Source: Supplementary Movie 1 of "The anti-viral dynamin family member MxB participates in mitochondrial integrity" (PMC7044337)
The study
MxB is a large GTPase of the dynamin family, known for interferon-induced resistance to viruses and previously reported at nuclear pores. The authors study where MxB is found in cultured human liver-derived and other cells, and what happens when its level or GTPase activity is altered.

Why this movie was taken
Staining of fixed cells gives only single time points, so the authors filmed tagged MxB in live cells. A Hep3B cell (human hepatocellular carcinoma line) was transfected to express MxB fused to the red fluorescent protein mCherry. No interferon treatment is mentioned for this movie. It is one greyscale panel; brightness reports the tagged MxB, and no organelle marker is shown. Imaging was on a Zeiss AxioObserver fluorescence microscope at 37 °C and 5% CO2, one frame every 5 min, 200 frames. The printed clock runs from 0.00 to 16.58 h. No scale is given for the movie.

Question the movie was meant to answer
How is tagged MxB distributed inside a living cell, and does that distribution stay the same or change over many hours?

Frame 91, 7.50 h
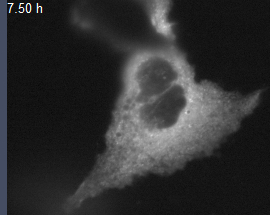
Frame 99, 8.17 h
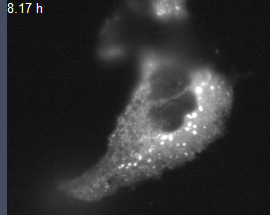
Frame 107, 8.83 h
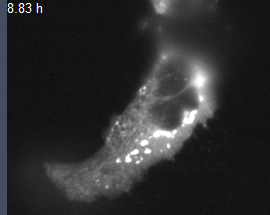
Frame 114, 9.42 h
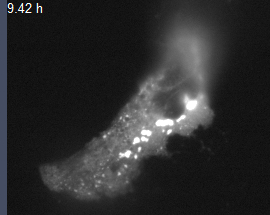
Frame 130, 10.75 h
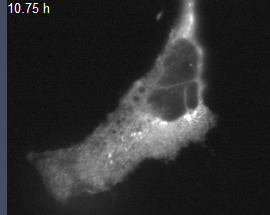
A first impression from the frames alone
MxB stays dispersed later at a signal at least as high as the one at which it assembled. Seen in frames: bodies nucleate at about 7.5-8 h from a moderately bright cytosol and dissolve by about 11 h. The cytosol then looks brighter at 12-14 h than before assembly, yet no bodies return in the remaining 5.5 h. Established knowledge: a simple one-component phase separation should remain assembled above its saturation concentration. Inference: the threshold itself must have moved, through GTP state, phosphorylation, a cofactor, or loss of a binding surface, and the cell may have entered a refractory state. Cell thickness confounds widefield concentration, so this needs a volume correction.

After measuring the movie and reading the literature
Antiviral protein stays dissolved at its clumping level
In one filmed liver-derived cell the antiviral protein MxB gathered into bright bodies twice and dissolved both times, then stayed spread out for about five hours at a signal no lower than when it last clumped, which suggests, but without a cell-volume measurement does not prove, that amount alone does not decide when it clumps.

MxB is an antiviral relative of dynamin. In this Hep3B cell mCherry-tagged MxB is first spread through the cytosol, gathers into bodies, and spreads out again. The first reader noticed that the later spread-out signal is at least as high as the one from which the bodies arose, and inferred that the assembly threshold had moved. The test that would settle this, concentration corrected for cell volume, cannot be run on this movie. The clean comparison rests on one cell, in 1 of 3 movies.

The observation holds in the pixels. Sharp spots rise from a texture baseline of about 13 to over 60 by 8 h, stay there until about 10.4 h and return to 15 by 11.7 h; the same counter detects the fainter 5 h burst, so its low values carry weight. A few tiny puncta persist late. Away from spots and edges, dilute signal is 107-110 before onset, 96-99 with bodies, and 129-135 afterwards. At matched footprint, dilute signal is 21% and total signal 14% above onset. Other masks give 2-16%, while the late median and the perinuclear ring show no clear rise. 'At least as high' is safe; 'brighter' is not general.

Both dissolutions (2 of 2 in this cell) happened without a fall in total signal, which is not what dilution below a fixed threshold predicts. Some measurements cut the other way: dilute signal did not drop while bodies first formed, part of the later total rise is recovery from clipping and defocus, and after the first burst the median fell about 10% as the cell spread.

What moved the threshold, if it moved, is untested. Contraction follows assembly. Cytoplasm at the top of the field forms bodies within 10-20 minutes of the main cell, hinting at a shared trigger, but it may be the same cell. A refractory state is weakened, since the cell re-assembled 1.8 h after its first dissolution. Multi-component assemblies have no fixed threshold anyway.

In Movie 3 spots fall while dilute red roughly doubles, but a second cell becomes indistinguishable and late spot counts rise slightly. Movie 2 cannot test it.

The source paper's Fig. 2a already shows this cell's two cycles and calls the dissolution surprising. For MxA, cycling under osmotic and temperature change is established. MX2 condensates are reported in a 2024 paper seen only as a citation. What remains new is one intensity comparison in one cell: a modest new case of a known kind.

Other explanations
1. Thickness or volume only (true concentration lower later). For: signal is highest in a thick right lobe; median and perinuclear ring overlap with earlier values. Against: at equal footprint integrated signal is +14%, and later the cell is both wider and holds more total signal. Height could still have grown. About 20%.
2. Shared environmental swing (temperature, tonicity, CO2). For: cytoplasm at the top, visibly parted in the focal plane from about frame 84, forms bodies at 92-104, within 10-20 min of the main cell; sister protein MxA is tonicity- and temperature-sensitive. Against: 1 event only, and out-of-focus arms may make it the same cell; Movies 2 and 3 have other timings, session unknown. It is a way to move the threshold, not an opponent of it; about 35% as cause.
3. Contraction and crowding as trigger. For: footprint is smallest with bodies. Against: bodies start at frames 89-92 at about 17.9 k px and contraction follows from about frame 95; the first burst occurs while footprint grows; dissolution starts at 125-127 while footprint is still small. About 10%. Footprint is not volume, so osmotic change is not excluded.
4. Heterotypic or surface-limited assembly with a limiting partner or mitochondria, where no fixed MxB threshold is expected (mitochondrial contact). Fits all data, untested; about 40% within the moving-threshold class.
5. Late diffuse signal is another pool (freed mCherry, newly made or assembly-incompetent tag). For: total signal rises over twofold in the movie. Against: dilute signal rises as bodies are lost. Not excluded; about 12%.

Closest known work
Nearest: PMC7044337 (opened; the source): same cell, same two cycles shown and described. Left as new: only the measurement that dispersed signal afterwards is not lower than at onset.
PMC9655878 (opened): MxA condensates (GFP-MxA also in Huh7 and Hep3B, by its citation) dissolve in 1-2 min in hypotonic medium and reassemble on return, or spontaneously in 7-15 min, ATP-dependent. Same: an Mx protein cycles without a need for changed amount. Differs: MxA, imposed osmotic stress, minutes not hours.
PMC12248889 (opened): temperature and WNK-SPAK/OSR1 kinases tune the MxA cycle; condensed versus dispersed fraction measured. Differs as above.
PMC8289413 (opened): dilute concentrations and thresholds are not fixed in multi-component condensates; so the one-component argument excludes only the simplest model.
PMC11898759 (opened for its citation): cites Moschonas et al. 2024, MX2 forms nucleoporin-comprising cytoplasmic biomolecular condensates; original not found by search and not read, so overlap is unknown.
PMC10986937 (opened): no condensate passage found. PMC7479153 (abstract only): GFP-tagged Drp1 makes disassembly-refractory puncta, a tag caution.

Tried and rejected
Whole-frame Otsu masks include neighbours; replaced by connected-cell masks with top rows excluded. The first full measurement failed on a data-type error and was rerun. White-top-hat focus area never returned to baseline, since edges and veils enter it; replaced by local peak counts, which detect both the faint 5 h and the bright 8-10 h bursts. Automatic nuclear area was too unstable as a volume proxy. Movie 2 dilute comparison dropped because the black level hides dilute red. Contraction as trigger judged unlikely by timing. Lasting refractory state unsupported because of the earlier re-assembly.

